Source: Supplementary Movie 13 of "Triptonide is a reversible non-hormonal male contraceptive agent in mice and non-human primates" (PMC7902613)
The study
The authors give triptonide, a compound purified from a Chinese herb, by mouth once a day to adult male mice and cynomolgus monkeys, and examine sperm shape, movement, number and male fertility during dosing and after it stops.

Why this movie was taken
It belongs to the follow-up after dosing. It shows live ejaculated sperm from adult male cynomolgus monkeys given 0.1 mg/kg body weight daily, then sampled 6 weeks after dosing stopped. The movie description says 10 weeks of dosing; parts of the paper say 8. Semen was collected by rectal electrical stimulation, held at 37 °C for 30 min and diluted in sperm medium; for analysis, a 10 µl drop went into a pre-warmed Makler counting chamber. Single panel. No fluorescent marker is described; the whole field is green, so the colour should not be read as a reporter. No clock or scale bar is visible in the frames supplied; frame interval and magnification are not stated. About half of the 569 frames are duplicates.

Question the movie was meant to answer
What do the sperm look like, and how do they move, 6 weeks after dosing stopped?

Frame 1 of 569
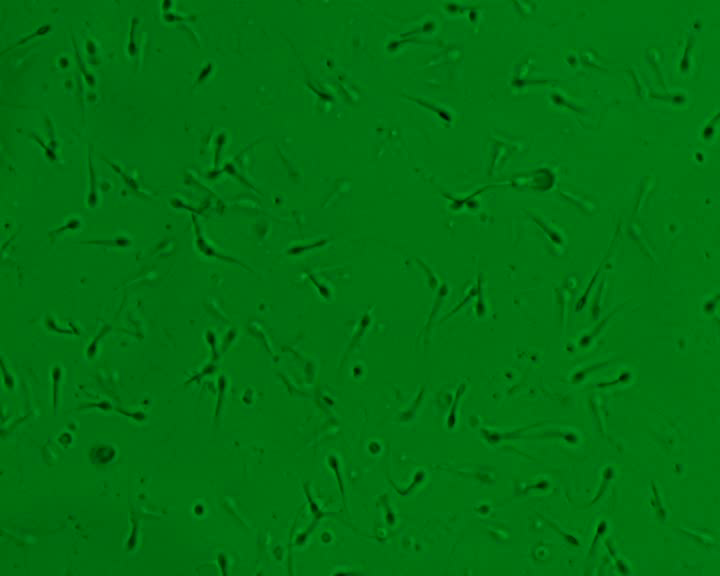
These are ejaculated macaque sperm, each with a compact head carrying condensed DNA and the acrosome, a midpiece packed with mitochondria, and a long flagellum. In the flagellum, dynein motors slide the axoneme's microtubules using ATP, and the resulting bending waves push the cell forward. That works only if spermatids were properly remodelled in the testis, with the head aligned on a straight neck and excess cytoplasm stripped away, and then matured in the epididymis. Triptonide is reported to disrupt this late remodelling, leaving bent-back heads and poorly moving sperm. In macaques, spermatogenesis takes roughly six weeks, plus about a week or more in the epididymis, so these cells probably completed their final shaping after dosing stopped. The movie therefore tests whether the testis again makes sperm that can swim.

Sperm are plentiful here, and many show an oval head with the tail trailing in line, with no obvious fold at the neck. Some tails look angled or curved, but a single frame cannot separate a deformity from a beating flagellum or overlapping cells. Several sperm meet in small groups, among scattered round bodies that could be immature germ cells, leukocytes or shed cytoplasm. Motility cannot be judged yet.

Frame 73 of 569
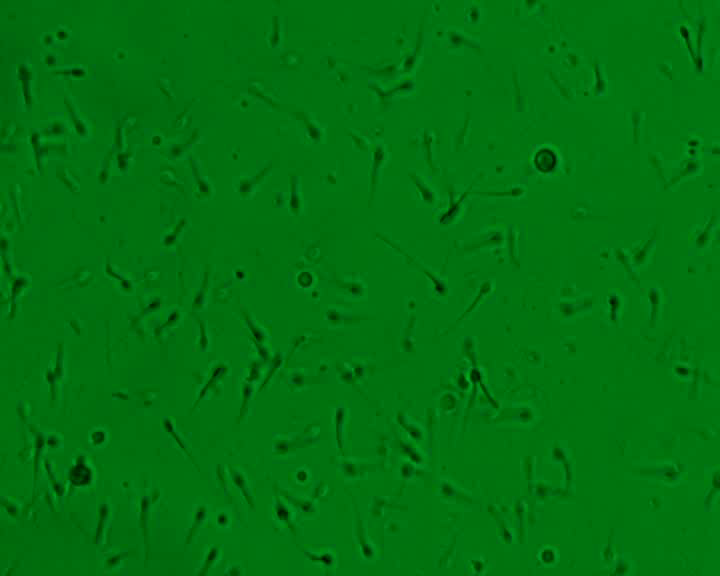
Most of these sperm are swimming under their own power. Typical swimmers go head-first along nearly straight paths, covering about seven head lengths every ten frames, so nearly the whole population has rearranged, while the two large round cells, which have no flagellum, end only about a cell width from where they began and move in different directions. A current in the chamber would have carried both kinds of cell together, so the sperm displacement must come from beating flagella. That implies the axonemal dyneins are working and supplied with ATP, probably from both midpiece respiration and glycolysis along the tail.

A few sperm do not join in: two lying near the ringed round cell hardly leave their places. Another, toward the lower edge, keeps its tail hooked to one side and swings its head steadily round from up-right to left by about frame 40 with little headway, as a lopsided beat would turn it. The small groups seen at the start have broken up and others have formed elsewhere, so most were probably passing encounters rather than stable agglutination. Many heads sit in line with their tails, as expected if spermatid remodelling has recovered.

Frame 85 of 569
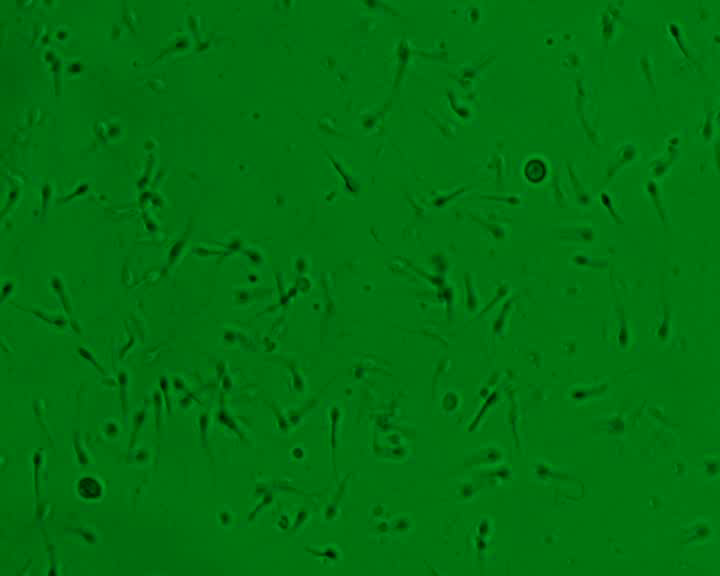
The sperm are mixed: many make real forward progress, while a minority stay put. One sperm, coming up from below the darker round cell, keeps its head in front and covers more than its own length on a nearly straight course; another, above the centre, advances more slowly with its tail trailing. Sustained progress needs bends travelling regularly along the flagellum and a neck that passes that thrust to the head, so these cells probably have well-assembled axonemes and necks.

Other sperm, including a long-tailed cell near the centre and a bent one at the lower edge, barely advance. They may be dead, stuck to the glass or poorly formed; healthy ejaculates also contain such cells. The dark round cell shifts one way then back, probably jostled by passing sperm, and the crowd near it loosens as members move on, which again argues against lasting agglutination.

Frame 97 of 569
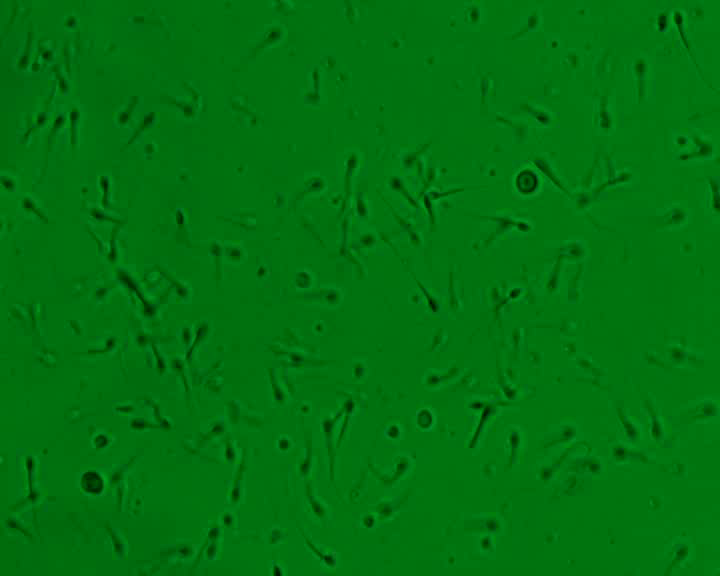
Two sperm toward the right side swim side by side, heads leading and tails trailing, and cover roughly a body length at a nearly steady pace on almost straight paths. Such steadiness means each flagellum is beating regularly, with dynein activity switching between the two sides of the axoneme so that the bends roughly balance and the path stays straight. Tail-less round bodies nearby shift far less and in differing directions, so fluid drift cannot explain this travel.

The non-progressive minority is persistent: the upright long-tailed sperm near the centre, the one at the lower edge and another by the left margin stay close to where they were while neighbours pass. Dead cells, adhesion to glass or leftover tail defects remain possible. The lower-left crowd has thinned and spread out, although a few sperm now line up end to end there. Their contact is too brief to call agglutination.

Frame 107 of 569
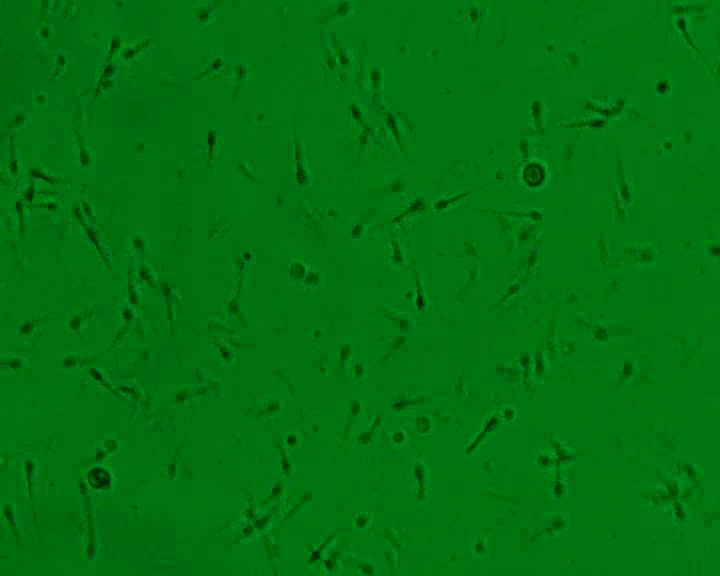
The progressive sperm keep their thrust even when passing close to other cells. One swims head-first past a small round body at lower left of centre, covering at least its own length on a nearly straight line, while that body hardly moves. Each flagellum therefore probably drives its own cell, with bends that stay regular as it passes an obstacle. The tangle near the centre has mostly emptied and new groups have formed toward the lower right, so contacts there also look temporary.

The stalled cells remain stalled: the left-margin sperm, a long-tailed one near the centre and one beside the ringed round cell shift only slightly. Their tails look extended, which fits dead or weakly beating cells better than vigorous circling. One stationary cell at lower centre stays thick along its length across the interval; it could carry leftover cytoplasm, a remnant of faulty remodelling, or be two adhering cells.

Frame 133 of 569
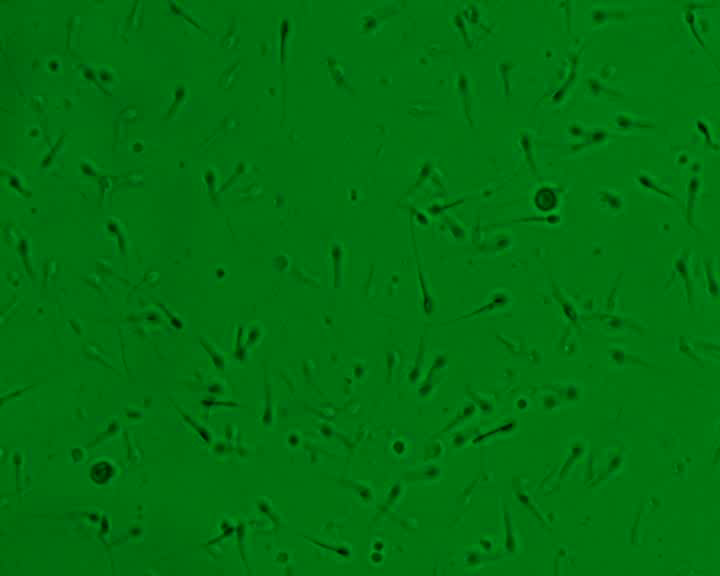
The swimming sperm move the cells around them, and the ringed round cell shows it best. It is almost still until a sperm swims up to its underside, passes it and comes out on the far side, still head-first; as the sperm goes by, the ringed cell shifts the other way by more than half its width within about six frames. A swimmer pushing with its head would have driven the cell along its own course. Backflow from the passing flagellum, which pushes fluid behind the sperm, is therefore more likely, though contact with the beating tail could add to it. The stalled sperm just below moves the same way by less than half as much, as expected for a local disturbance. The passing sperm covers about two visible lengths on a nearly straight course, consistent with a regular flagellar beat.

The stalled minority persists: the left-margin and long-tailed central sperm hold their places. The thick, stationary cell at lower centre turns to a flatter angle without leaving, so it is probably tethered or knocked by neighbours, though weak beating could contribute. Its staying thick as it turns fits retained cytoplasm or two joined cells, still unresolved. The left and lower-right groups have dispersed, again arguing against lasting agglutination.

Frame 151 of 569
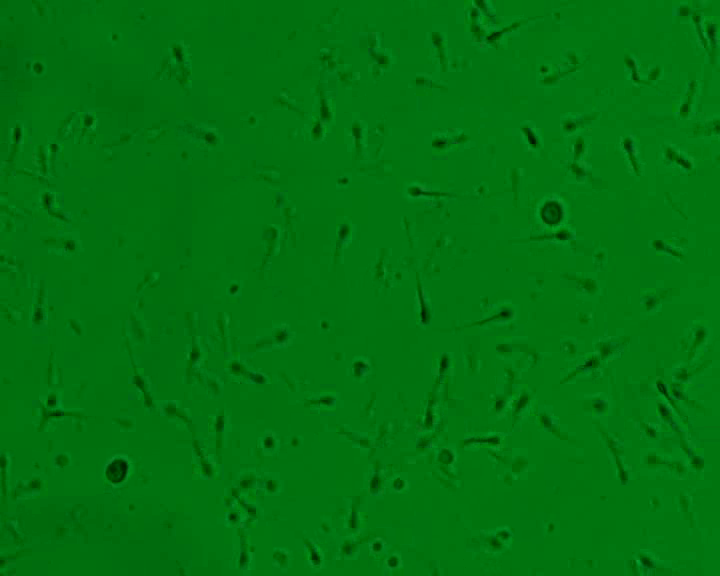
Not all forward swimmers go at the same pace. One sperm to the right of the ringed round cell moves head-first at a slow, fairly steady rate, about a third of the typical pace, and covers roughly its own visible length, while most neighbours are replaced altogether. Slower beating, a smaller bend or drag near the glass could explain the difference; beat frequency cannot be read here. Another sperm, above the central long-tailed cell, edges forward early and then holds its place, so it may have stuck or lost thrust.

The ringed cell and two stalled sperm near it creep the same way by similar small amounts, whereas the dark round cell drifts in another direction. No single swimmer explains this slower, shared movement, so local flow, probably stirred by many swimmers, is likely to contribute as well as the close pass seen before. The stalled sperm add no progress of their own.

Several sperm crowd together right of centre and then separate, another passing encounter. The thick cell pivots without leaving, still consistent with tethering.

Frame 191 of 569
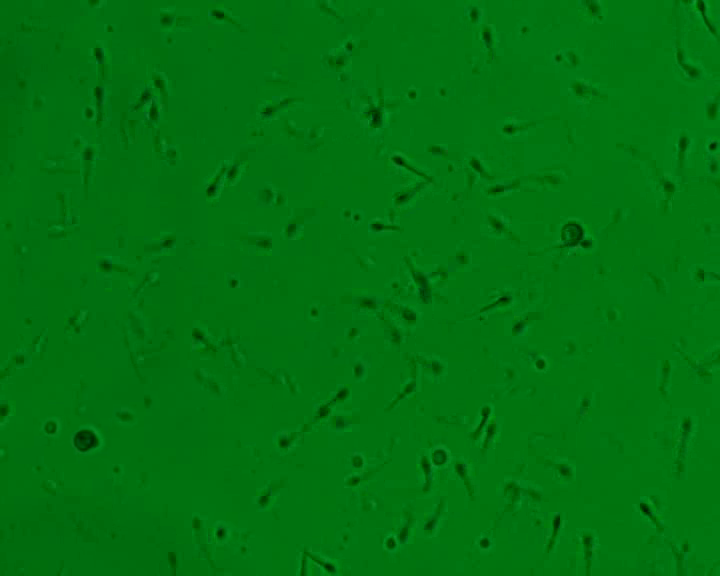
The progressive sperm differ clearly in thrust. Above and to the left of the ringed round cell, two sperm swim the same way, heads leading and tails trailing. The lower one covers more than twice as much per interval as the upper, yet each keeps a fairly steady pace. The upper head seems to sway from side to side as it advances, as expected when flagellar bends rock the head, though sparse sampling makes this tentative. The sperm above the central long-tailed cell, which I suspected had stuck, has crept forward again by a little less than its visible length, so it is probably sluggish rather than dead.

The ringed cell and the sperm touching it move together by about a cell width, suggesting adhesion or shared drift, while the other stalled sperm nearby does not follow. This weakens my earlier shared-flow explanation. The dark round cell and a small neighbour move the opposite way, so passing swimmers probably push or stir locally.

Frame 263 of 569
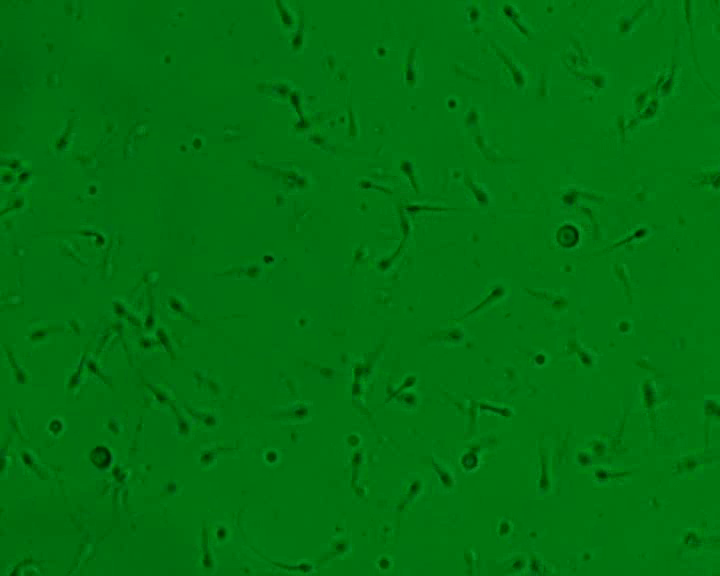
A slow but motile sperm has left the ringed round cell. The sperm whose head lay against it edges away head-first, its tail trailing, and covers roughly its own visible length in uneven steps while the round cell stays almost in place. Its flagellum is therefore probably generating weak thrust, and my earlier suggestion of adhesion or shared drift now looks less likely: the contact was loose or temporary.

Two other sperm near the centre barely move and keep the same orientation, tails extended, so they are probably dead or stuck. A short, thick cell below them flexes from arched to nearly straight without advancing; a folded tail, retained cytoplasm or two overlapping cells could explain it, and only the first two would be leftover remodelling defects.

Several sperm meet the dark round cell, which later shifts by about its own width, while its small neighbour hardly follows. That favours local pushing over general flow. Elsewhere, swimmers keep replacing one another, and a new crowd has gathered toward the left.

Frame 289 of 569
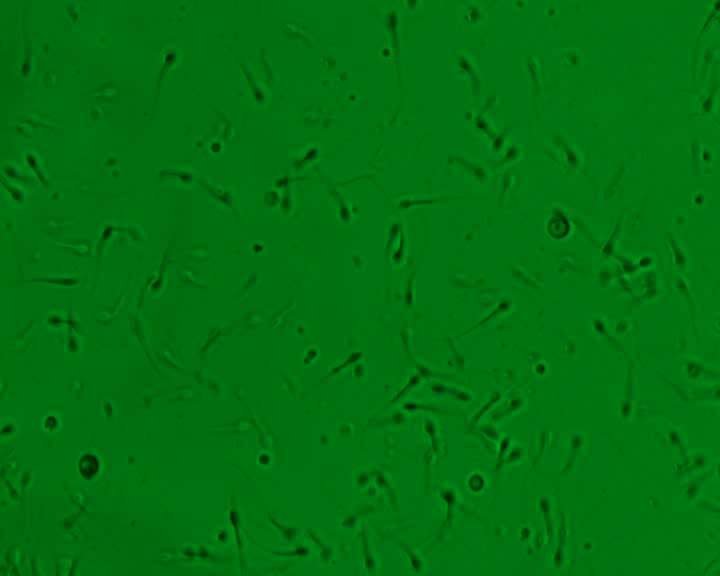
Two kinds of movement now separate more clearly: sperm that drive themselves and cells that are only carried. The sperm that had left the ringed round cell keeps much the same orientation but slides mostly sideways, by roughly half its visible length. A flagellum normally drives a sperm head-first, so jostling by neighbours probably explains much of this, and my earlier reading of weak thrust looks less secure. The ringed cell shifts the opposite way, which rules out one shared current.

The stalled central sperm keep their orientation with tails extended as others pass, consistent with dead or stuck cells. The thick cell below them is lost among arriving swimmers, so its possible tail defect stays unresolved.

The swimmers keep exchanging neighbours: the left crowd has dispersed, and groups have formed at lower centre and beside the ringed cell. Two sperm lie tail to tail with heads pointing opposite ways, probably overlapping rather than joined. Motility in the population therefore persists alongside a stationary minority.

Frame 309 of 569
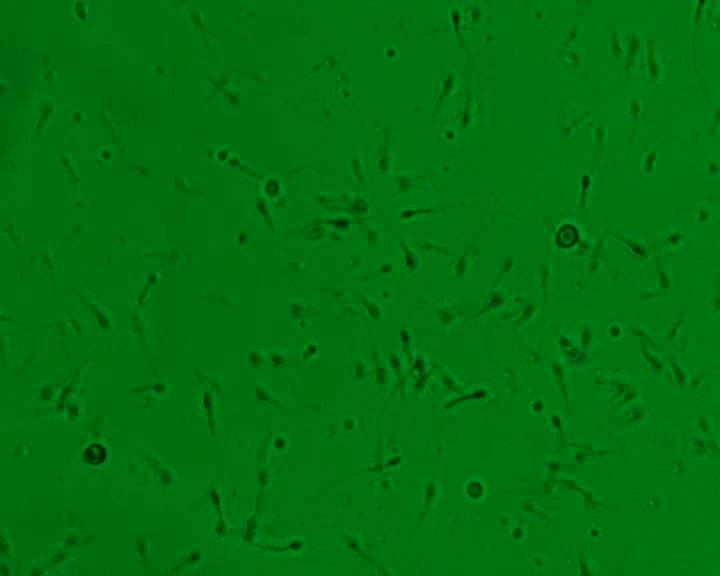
The stationary minority now looks like more than one state. Two sperm, the sideways-lying cell left of the ringed cell and another below and to its left, keep almost the same place and orientation with tails extended, so they are probably dead, very weak or stuck along their length. Between them, another sperm holds its head nearly in place while its tail swings from upright to slanting. That fits a head stuck to the glass with the tail still free, though neighbours could be pushing it.

Below these, a thick, curved cell, perhaps the one I had lost, flattens gradually and then tilts back without leaving; whether it is folded or carries cytoplasm remains unclear.

The swimmers keep exchanging places. One lies head-on against the ringed cell and is then gone, while that cell barely shifts; the small round cell below moves out by about its width and returns, probably stirred by passing flagella. The crowd beside the ringed cell has cleared and another has formed near the centre, again consistent with brief encounters.

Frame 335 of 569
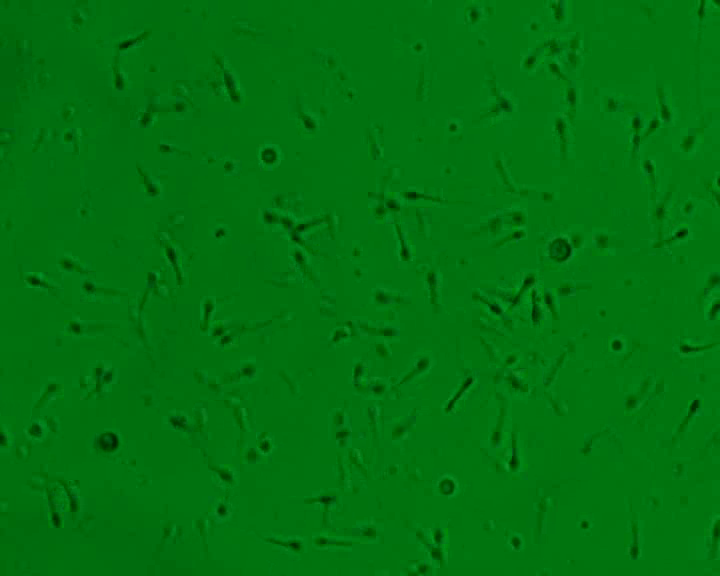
The thick cell at lower centre now reads more like one tethered sperm than two overlapping cells. It stays in place while turning from nearly flat to steep and changing from arched to almost straight, with one head-like end. Weak flagellar bending or pushes from neighbours could turn it. Its stout, short tail may be folded or carry cytoplasm, so a leftover remodelling defect remains possible but unproven.

The sperm below and to the left of the ringed cell advances slowly but head-first, by roughly half its visible length late in the interval, so its flagellum probably still gives weak, regular thrust. The sideways-lying central sperm and the long-tailed one in the left half hold their places as faster swimmers replace one another.

Round cells without flagella move in different directions, some by more than their own width, which favours local stirring by swimmers over one current. The ringed cell's softened outline probably reflects a change in focus, not cell damage.

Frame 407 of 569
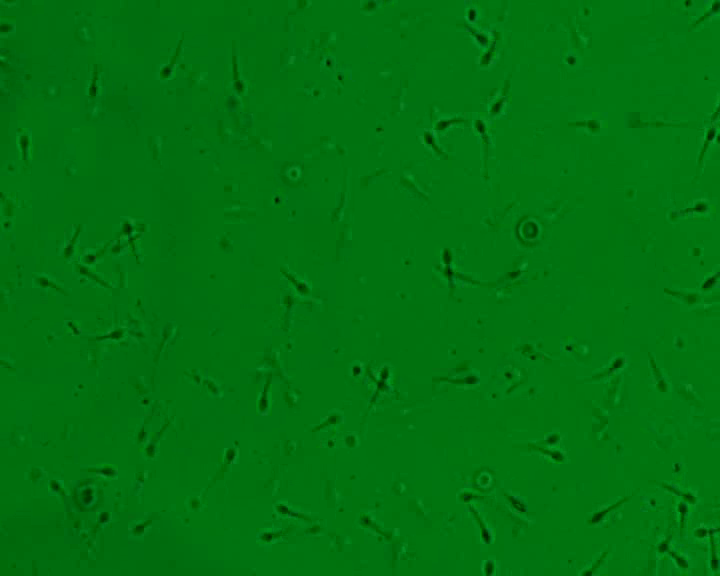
The sperm keep swimming vigorously, but one motile cell at lower centre circles instead. Its tail stays hooked to the same side while its head turns steadily counterclockwise, pointing right near frame 341, up by about 357, left by 375 and downward by about 390, and it hardly leaves its place. A normal bending wave reverses its curve every beat, so a bend that keeps its side through such a turn points to a lopsided beat or a bent midpiece. Most other heads are oval with tails in line.

The swimmers' combined beating probably stirs the fluid enough to carry cells that cannot swim. The dark round cell drifts away fairly steadily by about two of its own widths, whether or not sperm touch it. The ringed cell stays put at first and then moves another way. Tiny rod-like marks, probably on the glass, stay fixed, so the field itself has not shifted. Slow local flow now seems a better explanation for the dark cell than the direct pushing I favoured earlier.

Almost every sperm has been replaced between views. The round cells become bright-edged rings together, indicating a focus change, so the seemingly thinner field does not show sperm loss. The thick cell and long-tailed stationary sperm can no longer be followed confidently, leaving their possible defects unresolved.

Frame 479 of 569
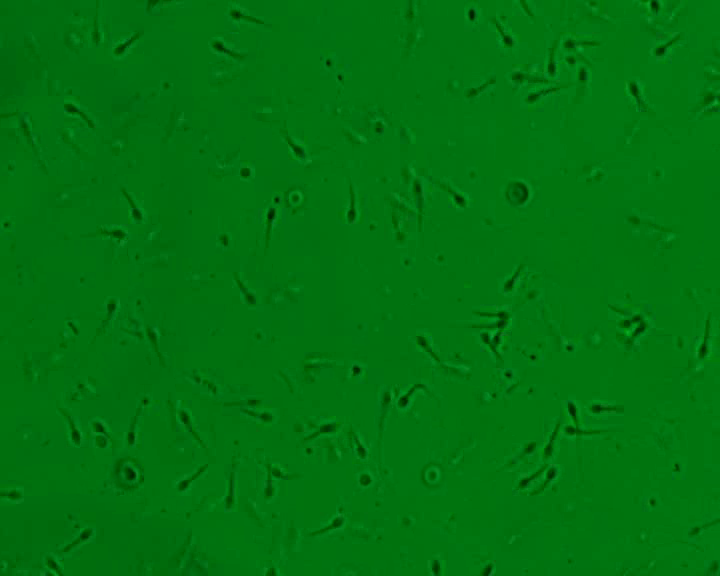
The hooked sperm keeps circling, which makes a persistently lopsided beat likely. Just below the centre, the same cell stays in a small area with its tail bent to the same side while its head turns from rightward near frame 420, through upward, to leftward by 470 and down and left by 479. It last pointed up near frame 357 and does so again near 443, so one counterclockwise turn takes roughly 90 frames. A flagellum whose bends are stronger on one side turns a sperm; in mouse sperm, cells that fail to roll about their long axis let this asymmetry carry them in circles [PMC4354980]. A bent midpiece, a calcium-driven asymmetric beat or loss of rolling are therefore possible causes.

Beside it, an upright long-tailed sperm slides slowly sideways and pivots only slightly, so it is probably carried. The dark round cell advances in uneven steps, favouring local, changing stirring over the steady flow I proposed. Most sperm still exchange places rapidly, and many keep heads and tails in line.

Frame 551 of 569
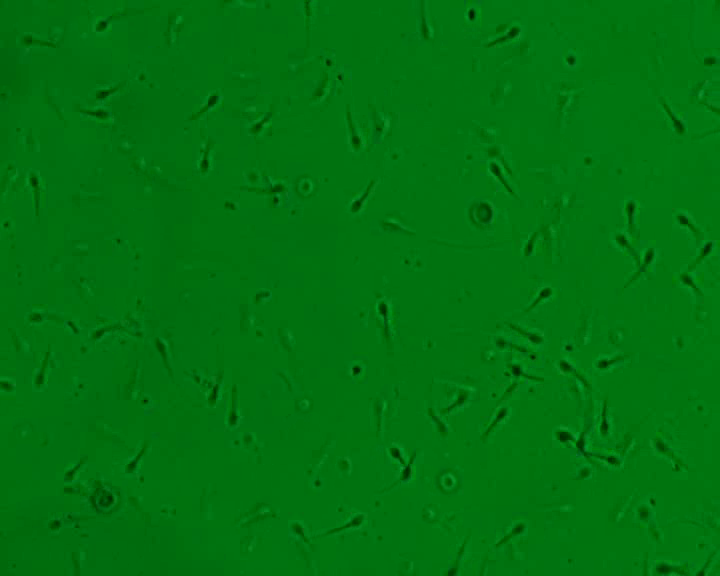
Active swimming persists to nearly the end of the recording, while at least one sperm still makes no headway. Most sperm are replaced between successive views. The crowd right of centre disperses and other sperm gather there and toward the lower right, so their flagella keep producing enough thrust to separate them after contact. The long-tailed sperm in the left half, which I had lost, can be followed again: it keeps its slant and barely moves, so it is probably dead or stuck.

The hooked sperm passes through several crowds and goes on turning the same way: down and left at first, rightward near frame 510, upward again near 537 and up-left by 551. Its second full turn takes about as long as the first, and its tail keeps the same curve even where swimmers knock against it. Its turning therefore belongs to its own flagellum rather than to neighbours or flow.

The two large round cells drift the same way by roughly one of their widths, unevenly, while two smaller ringed cells go roughly the opposite way. Recirculating flow stirred by the swimmers fits this better than purely local pushes.

Overall, many sperm have oval heads, in-line tails and forward motility, consistent with recovered spermatid remodelling. Without a dosed or control sample here, recovery cannot be measured from this movie alone.

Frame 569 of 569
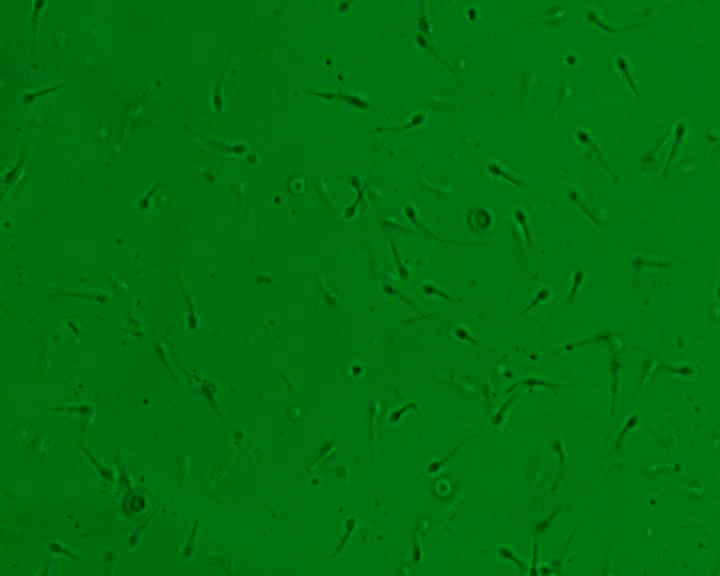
The hooked sperm is still turning steadily while making little headway. Just below the centre, its head swings from up-left through left to down-left, a little faster than before, while its proximal tail stays curved, and the cell shifts by only about its visible length. Straight swimmers cover that distance in about six frames, so its flagellum is spending its thrust on rotation; a bent midpiece, a calcium-driven asymmetric beat or failure to roll could cause this.

To its right, a straighter-tailed sperm moves head-first at a nearly steady pace over several visible lengths, as balanced bends would allow. Another sperm, below the ringed cell, stays put as the crowd around it clears, so it is probably dead or stuck. The stalled long-tailed central sperm seems to show its whole thin flagellum; in swimmers, beating probably blurs the distal tail, leaving mainly the midpiece region visible.

The movie therefore ends with vigorous progressive swimming alongside a minority of stalled or turning cells, whose cause it cannot identify.

